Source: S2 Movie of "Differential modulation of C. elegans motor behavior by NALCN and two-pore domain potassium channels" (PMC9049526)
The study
The authors use genetics and behavioural assays in the nematode C. elegans to ask how two kinds of leak channel affect motor behaviour: two-pore domain potassium channels (K2Ps, called TWK in worms), which let potassium out of cells, and the NALCN channel, which lets sodium and other cations in. They score body curvature (amplitude of the body wave divided by its period) and count body bends after gentle touch.

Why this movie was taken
It is part of the basic description of worms with a loss-of-function mutation in the K2P gene twk-40 (the reference allele, mac425, is a 5 bp deletion). The caption says only "twk-40(lf)_Forward". In the paper's assay, young adults are on an agar (NGM) plate with a thin bacterial lawn, and forward movement is triggered by touching the tail with a worm pick; whether the touch itself is in the movie is not stated. Single panel, transmitted light, no fluorescent marker. Frame interval, playback speed and scale are not given. A separate movie shows wild type (N2).

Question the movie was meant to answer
What are the body posture and forward locomotion of a twk-40 loss-of-function worm like?

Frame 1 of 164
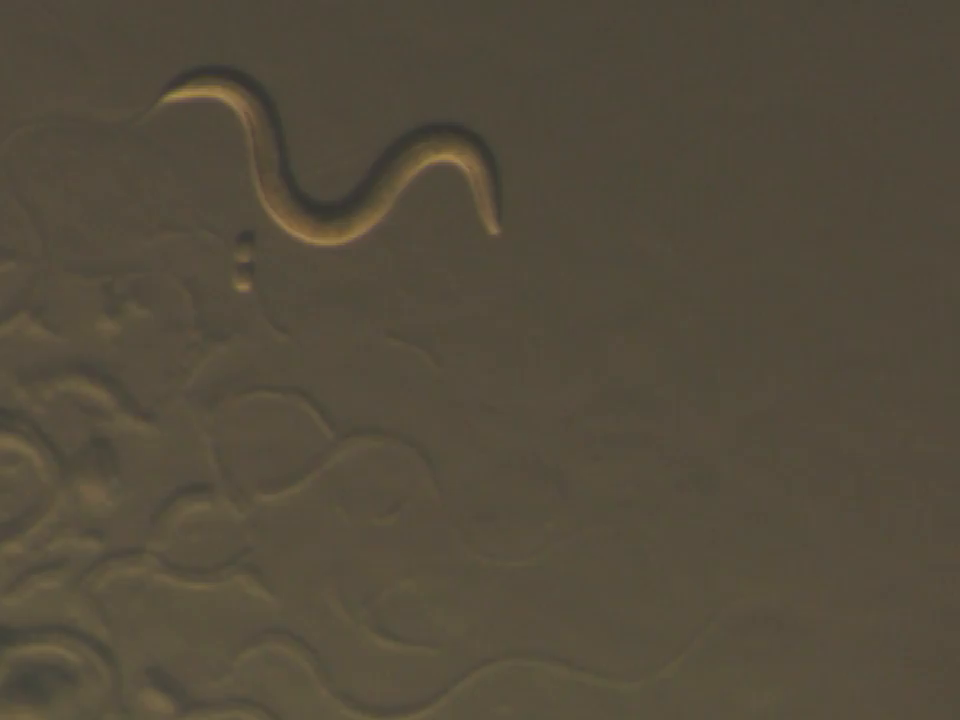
The system is the motor circuit of an adult C. elegans crawling on its side on agar, so every bend is dorsoventral. Normally, touch to the tail excites mechanosensory neurons that recruit forward premotor interneurons (AVB, PVC). These drive B-type cholinergic motor neurons, which contract body-wall muscle on one side while GABAergic neurons relax the opposite side. Stretch feedback passes each bend from head to tail, and the backward-travelling wave pushes the worm forward.

Potassium leak through K2P channels holds neurons near rest, opposing the depolarising sodium leak through NALCN. Losing TWK-40 should therefore make the cells that use it more excitable; the movie asks how that alters posture and forward crawling.

Here the mutant holds a coordinated, sinusoidal posture, with about three alternating bends along the body. The blunt end is probably the head, and the finely tapered tail lies at the start of a faint groove, suggesting that it arrived by moving forward. The bends look deep, which would fit strong motor drive, but wild-type worms also bend markedly, so this needs the N2 comparison. Muscle on both sides can evidently contract, so the worm is neither limp nor rigidly paralysed. One frame cannot show speed or wave propagation, and no touch is visible.

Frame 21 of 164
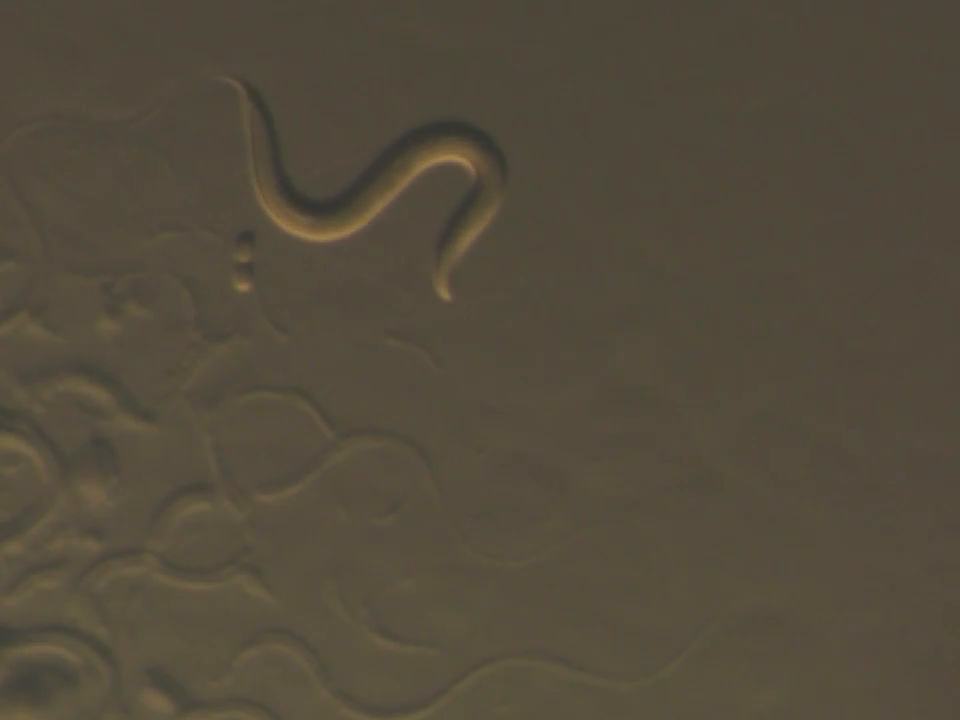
The mutant is crawling forward, with the blunt end leading, which confirms that it is the head. The tail slides along the path already taken, while the mid-body trough and the anterior crest stay almost fixed on the agar. Each body segment therefore takes up the bend of the one ahead: the wave travels backward along the body and is converted to thrust with little slip. This fits intact B-type motor neuron output and stretch coupling without TWK-40.

The head first swings further toward the side it was already bending to, tightening the anterior bend almost into a hairpin; its tip then flexes the opposite way, starting the next half-wave. Head motor circuits can thus still switch between dorsal and ventral muscle. Prolonged motor drive, from lost potassium leak, could explain the deep bend, but so could an ordinary steering turn; repeated deep bends would favour the former. The worm has advanced roughly a sixth of its length, but without a timescale its speed cannot be judged.

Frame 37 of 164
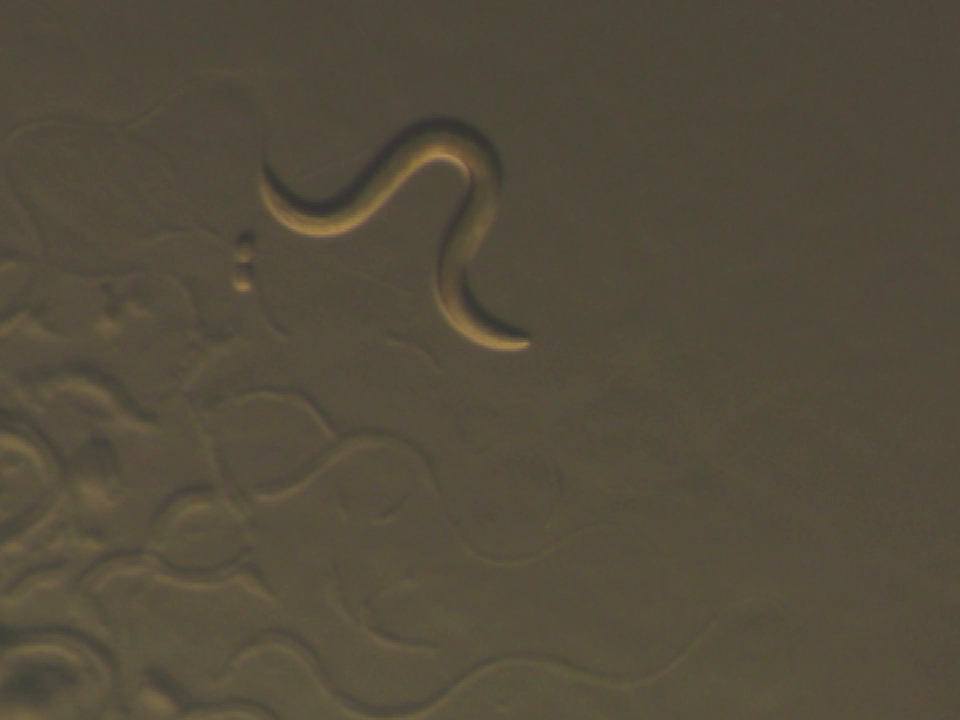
The mutant completes a switch of bending side at the head and passes the earlier bend back along its body. The head tip's counter-flexion has grown into a full bend opposite to the one behind it, so muscle on the other side is now contracting. This does not happen in one smooth sweep: the head flexes, partly straightens as it reaches forward, then curls again more strongly. Head motor neurons such as SMD and RMD probably layer these small swings on the slower body rhythm, as described in wild type.

The sharp bend behind the head stays almost fixed on the agar, opening slightly, while more posterior segments enter it. Ventral cord motor neurons therefore carry much of this deep bend into the mid-body, although a steering turn would propagate too. The tail slides another sixth or so of a body length along its track, without reversal. Losing TWK-40 has not locked either side in contraction or disrupted the alternation, but this is still only about half a cycle.

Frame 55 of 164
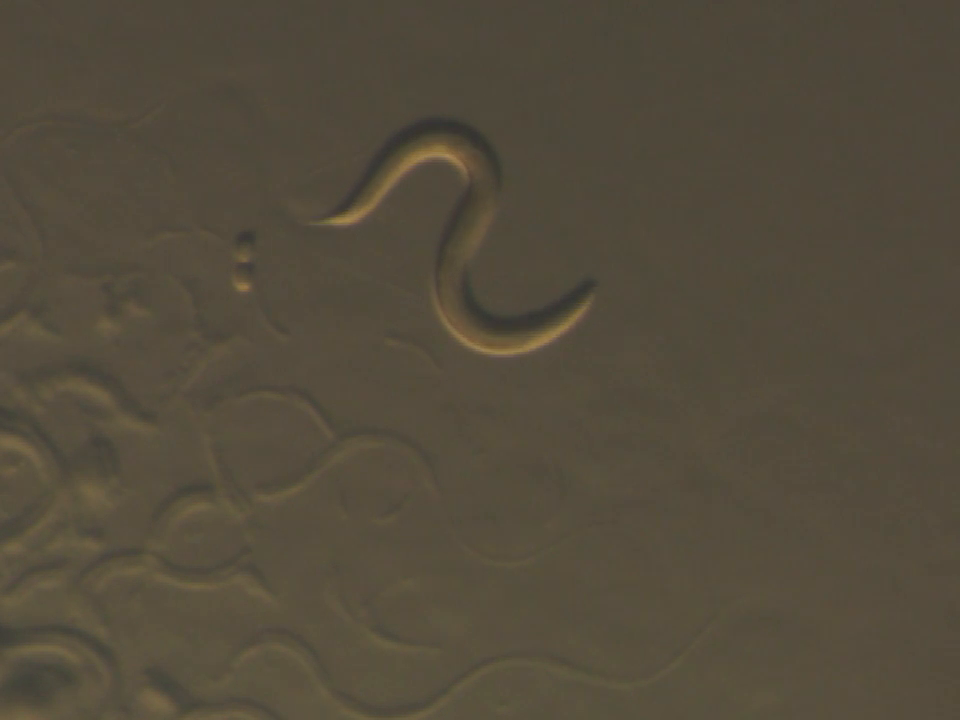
The mutant builds a second deep bend, on the opposite side of the body from the first, so both dorsal and ventral muscle can now be seen to curve it strongly. The new anterior bend has widened into a U that turns the body about as far as the older crest behind it, roughly 170 degrees each. That makes a single steering turn less likely and fits stronger motor drive on both sides, as lost potassium leak could produce, though only the N2 comparison can show that it is abnormal. Head muscle again works in steps: the head tip straightens as it extends, then curls further into the bend.

The older crest stays in place on the agar while more posterior segments pass through it. The tail slides down to the floor of the trough it occupies, so about half of that half-wave has run off the end of the body. B-type motor neurons probably keep relaying each bend without a break. The worm gains about a seventh of its length, a similar pace to before, with no pause or reversal.

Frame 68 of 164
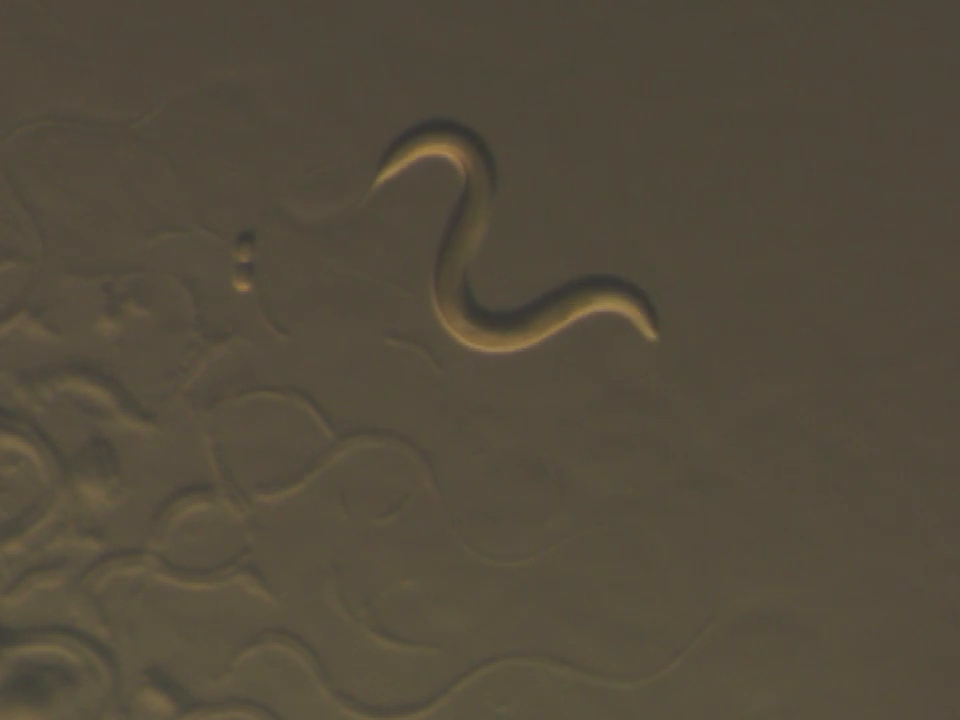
The mutant's head circuit ends the second bend and swings back to the side of the first, so head muscle has now gone through roughly one full cycle of alternation. The tip straightens, crosses over and hooks the other way in one smooth sweep, without the stepwise reaching seen at the previous switch. Motor neurons lacking TWK-40 can thus still end a bend on time; stretch feedback, cross-inhibition and other potassium channels probably suffice.

The U-shaped bend opens somewhat as the head counter-flexes, leaving it shallower than the older crest behind it. This tempers the earlier impression that the two bends were equally strong, though both remain deep. Both bends stay nearly fixed on the agar while the body slides through them, and the tapering tail now enters the crest, leaving its groove behind. The worm advances about an eighth of its length at a similar pace, still without a reversal.

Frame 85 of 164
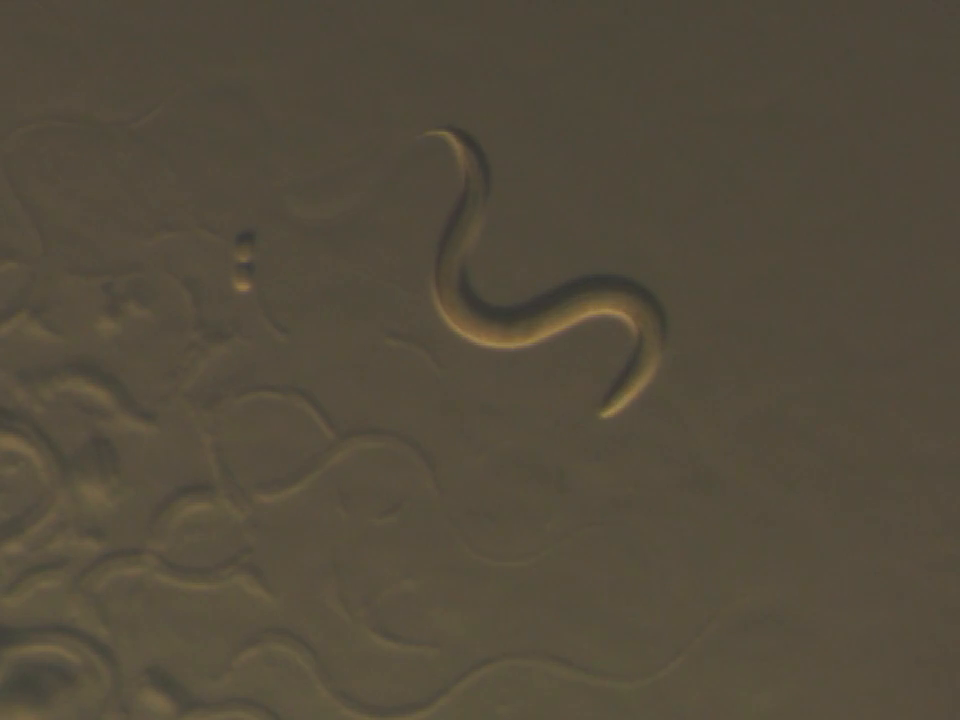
The mutant's head muscle builds a third deep bend, on the same side as the first. The head now points partly back beneath the body, having turned by about as much as it did in the first crest and more than in the U-shaped bend between them. A single steering turn is now a poor explanation. Repeated strong motor drive, as lost potassium leak might produce, fits better, although N2 must show whether this depth is abnormal.

The head flexes quickly at first, then its tip partly straightens as it reaches forward before the curl deepens again. Stepwise head movement has therefore returned, probably from fast head motor circuits layered on the slower body rhythm.

The U-shaped bend holds its place and shape while the body slides through it, so the ventral cord is still relaying curvature with little loss. The tail is leaving the first crest, which has now passed along nearly the whole worm. Forward progress is roughly a seventh of body length, without reversal.

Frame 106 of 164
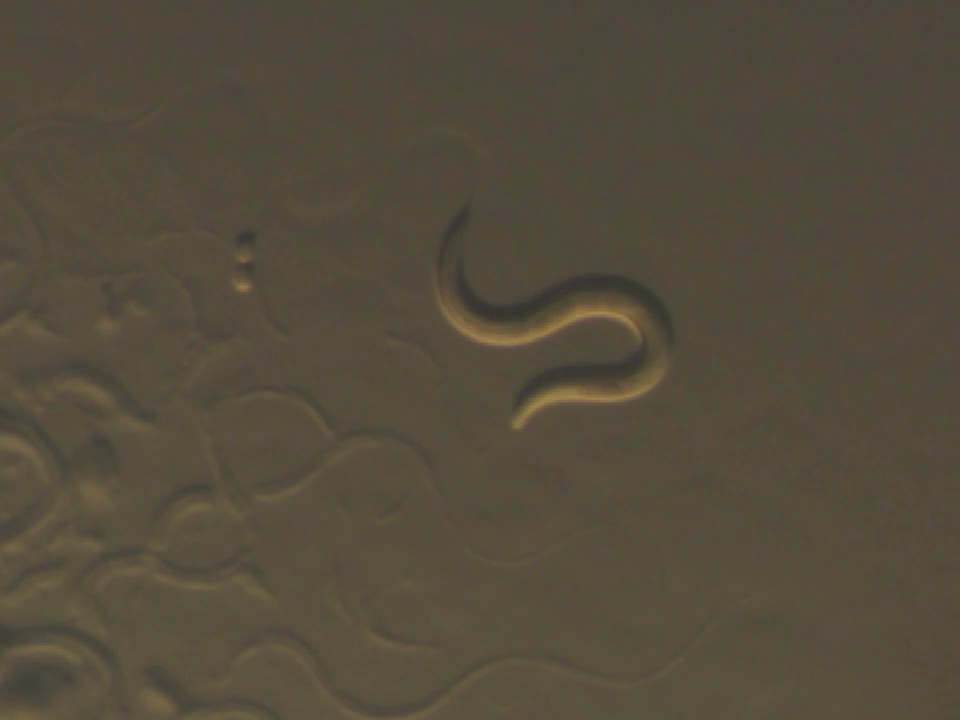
The mutant carries its third bend past a half-turn before the head circuit ends it. The head curls until it points back beneath the trunk, briefly stops curling as it extends, then flexes the opposite way to begin another half-wave. It never touches the body, and no reversal came before, so this is a very deep forward bend rather than a typical closed omega turn. Prolonged drive to one side, as reduced potassium leak might cause, fits this overshoot, yet the switch still occurs.

This crest is deeper than the opposite-side U behind it, as the first crest was, so an added bias toward one side, such as gradual steering, remains possible; my last note looked only at a single turn.

The new bend stays near one place on the agar as the body enters it, while the tail leaves the first crest and enters the U. The worm gains roughly a fifth of its length at a similar pace, so propagation still works despite the depth.

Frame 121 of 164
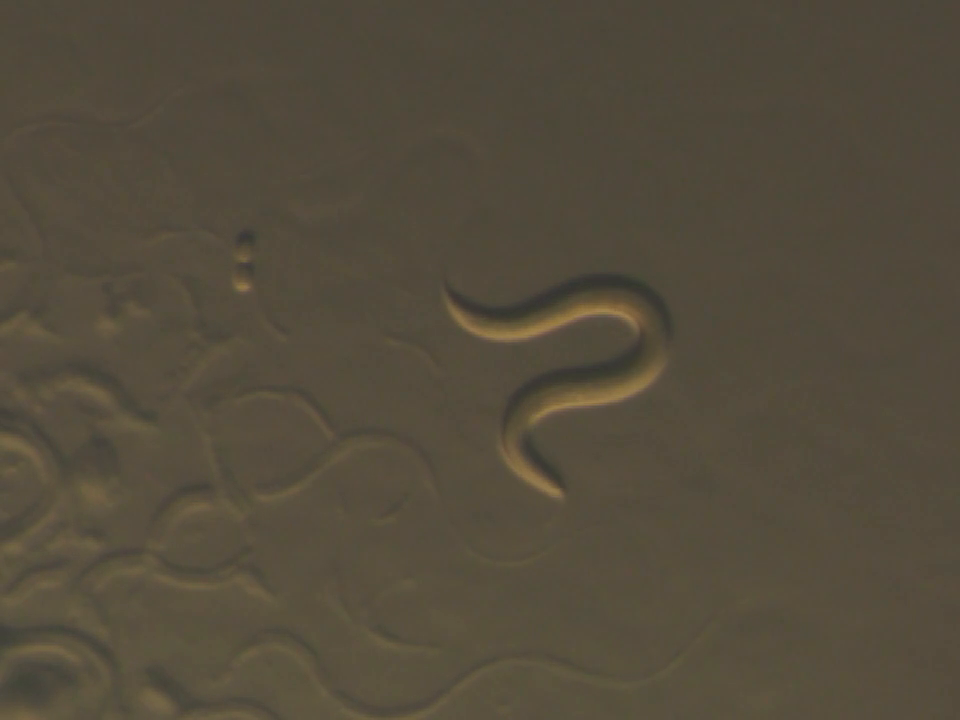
The mutant's head circuit completes the switch out of the over-deep third bend and builds a fourth, on the same side as the U-shaped one. In one smooth sweep, with no stepwise reaching, the head, which had already begun to counter-flex, turns through roughly another 85 degrees until it points away from the trunk. This new bend is already about as deep as the U, so strong flexion recurs on both sides, although it remains far shallower than the crest behind it and a one-sided bias is still possible.

The second and third bends each occupied the head for about 40 frames, so my suggestion of prolonged drive to one side is weakened; stronger muscle activation is the better guess for the deeper crest.

The third crest stays in place as more of the trunk passes through it, and the tail slides about a seventh of a body length further into the U. Relay along the cord thus still works at these depths, at a similar pace and without reversal.

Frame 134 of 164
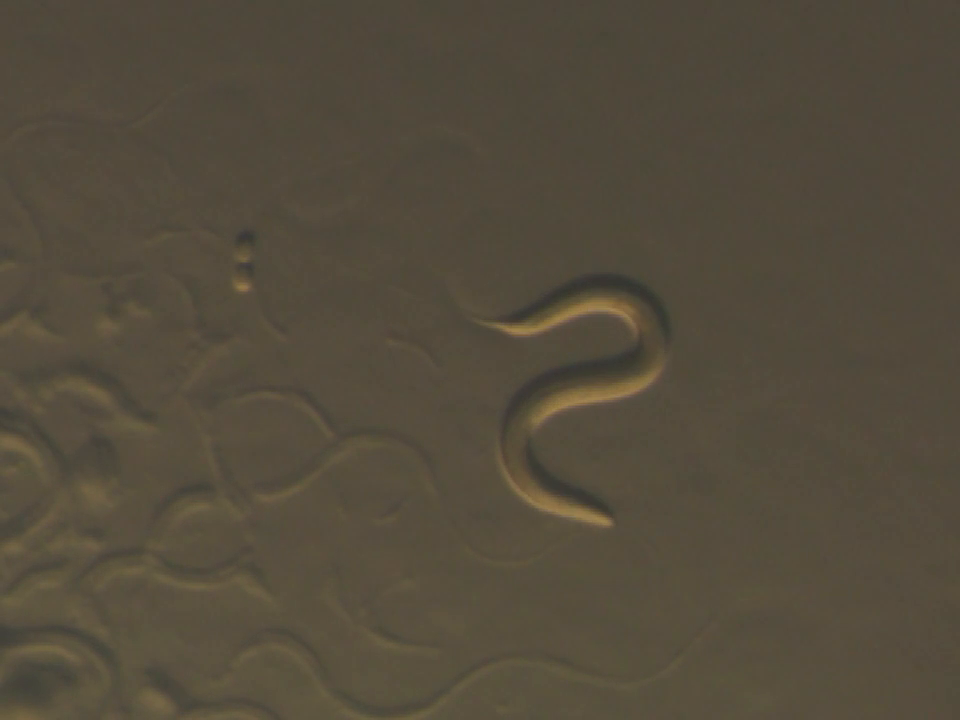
The mutant's head circuit deepens the fourth bend in steps rather than one sweep. The head tip first straightens and reaches forward, then curls again until it briefly hooks toward the inside of the bend, and finally relaxes slightly. This fits fast head swings, of the kind that SMD neurons drive in wild type (PMC7014571), riding on a slower drive that holds the neck flexed to one side. The last relaxation may be another such swing or the first sign of a switch.

The bend is now a broad C turning the body by roughly 155-165 degrees. That is deep, so muscle on both sides can curve the body strongly, as lost potassium leak could allow. It is still about 35-40 degrees short of the third crest on the opposite side, so a bias toward that side, or gradual steering, remains possible. N2 must show whether the depth itself is abnormal.

The trunk passes through the third crest with little slip, so cord relay holds, and the tail is still sliding round the U, where that half-wave is ending. Advance is about a tenth of body length, somewhat slower than before, without reversal.

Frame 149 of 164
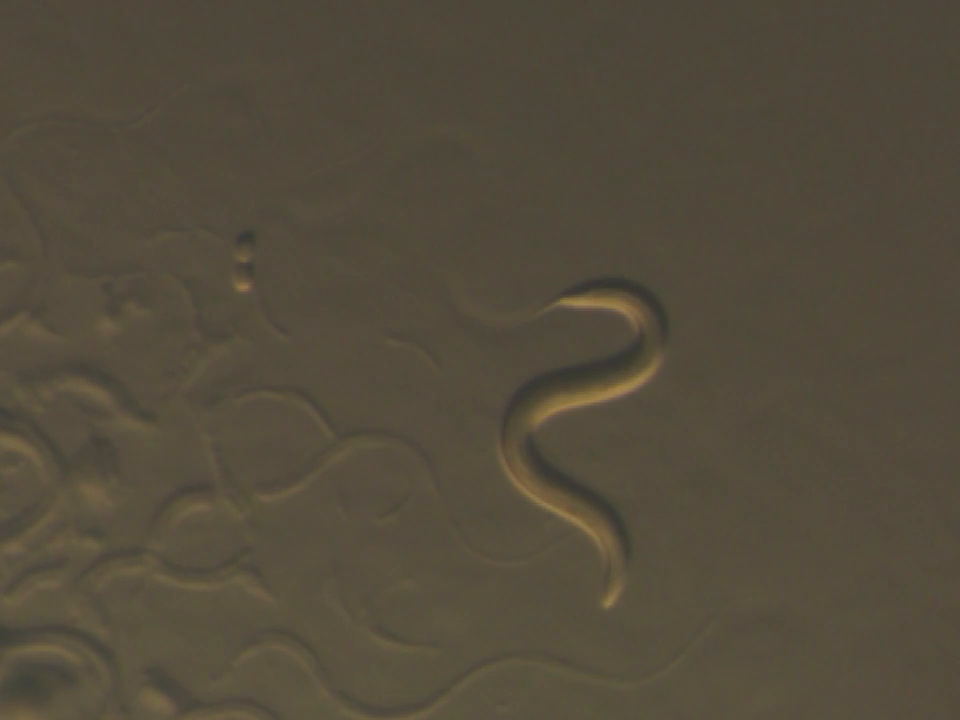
The mutant's head circuit ends the fourth bend and starts a fifth, on the side of the first and third, so head muscle has now gone through about two full cycles of alternation. The head turns steadily through about a right angle and hooks the other way, without curling back, continuing the slight relaxation with which the last interval ended. The second, third and fourth bends each held the head for about 35-40 frames. Losing TWK-40 therefore leaves the alternation regular, even if it probably strengthens motor drive; whether its tempo is normal is a separate question that this worm alone cannot answer.

The fourth bend opens to roughly 135 degrees as the head counter-flexes, much as the U did before it. The third crest, which holds at about 190 degrees, therefore stays clearly deeper than the bends on either side of it, and one side still bends more than the other. The third crest stays in place while the tail, having left the U entirely, enters it. The worm advances about a seventh of its length, still without a reversal.

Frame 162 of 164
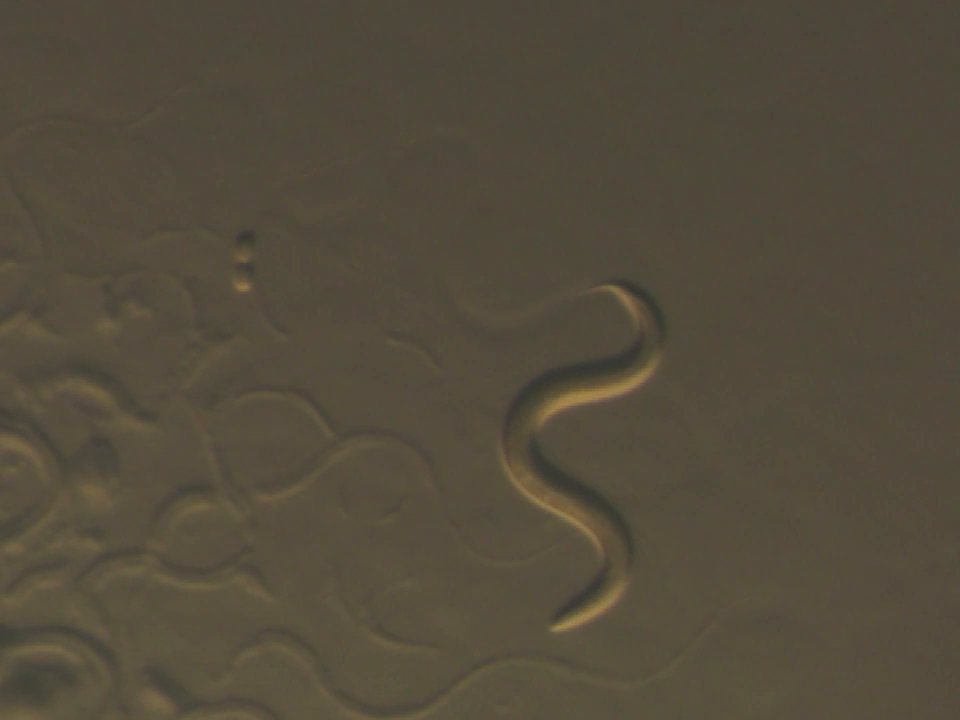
The mutant's head circuit deepens the fifth bend, again in steps. The head flexes quickly toward the side of the first and third bends, its tip straightens as it reaches forward, and then it curls further. The bend now turns the neck through roughly 120 degrees. It is still forming as the movie nears its end, so it cannot settle whether this side always bends more deeply.

The fourth bend keeps its place and shape as the trunk slides into it, and the tail rounds the third crest within its own track. B-type motor neurons and stretch feedback therefore probably still relay each bend along the cord. The worm gains slightly under a tenth of its length, without reversal.

Overall, this *twk-40* mutant crawls forward in a coordinated way, with repeatedly deep bends. The wild-type N2 worm in the companion movie bends less, about 55-110 degrees per bend against about 130-215 for fully formed mutant bends. The mutant's bends are therefore deeper than in that control, and stronger motor drive from lost potassium leak is a plausible cause, though one worm of each cannot prove it.

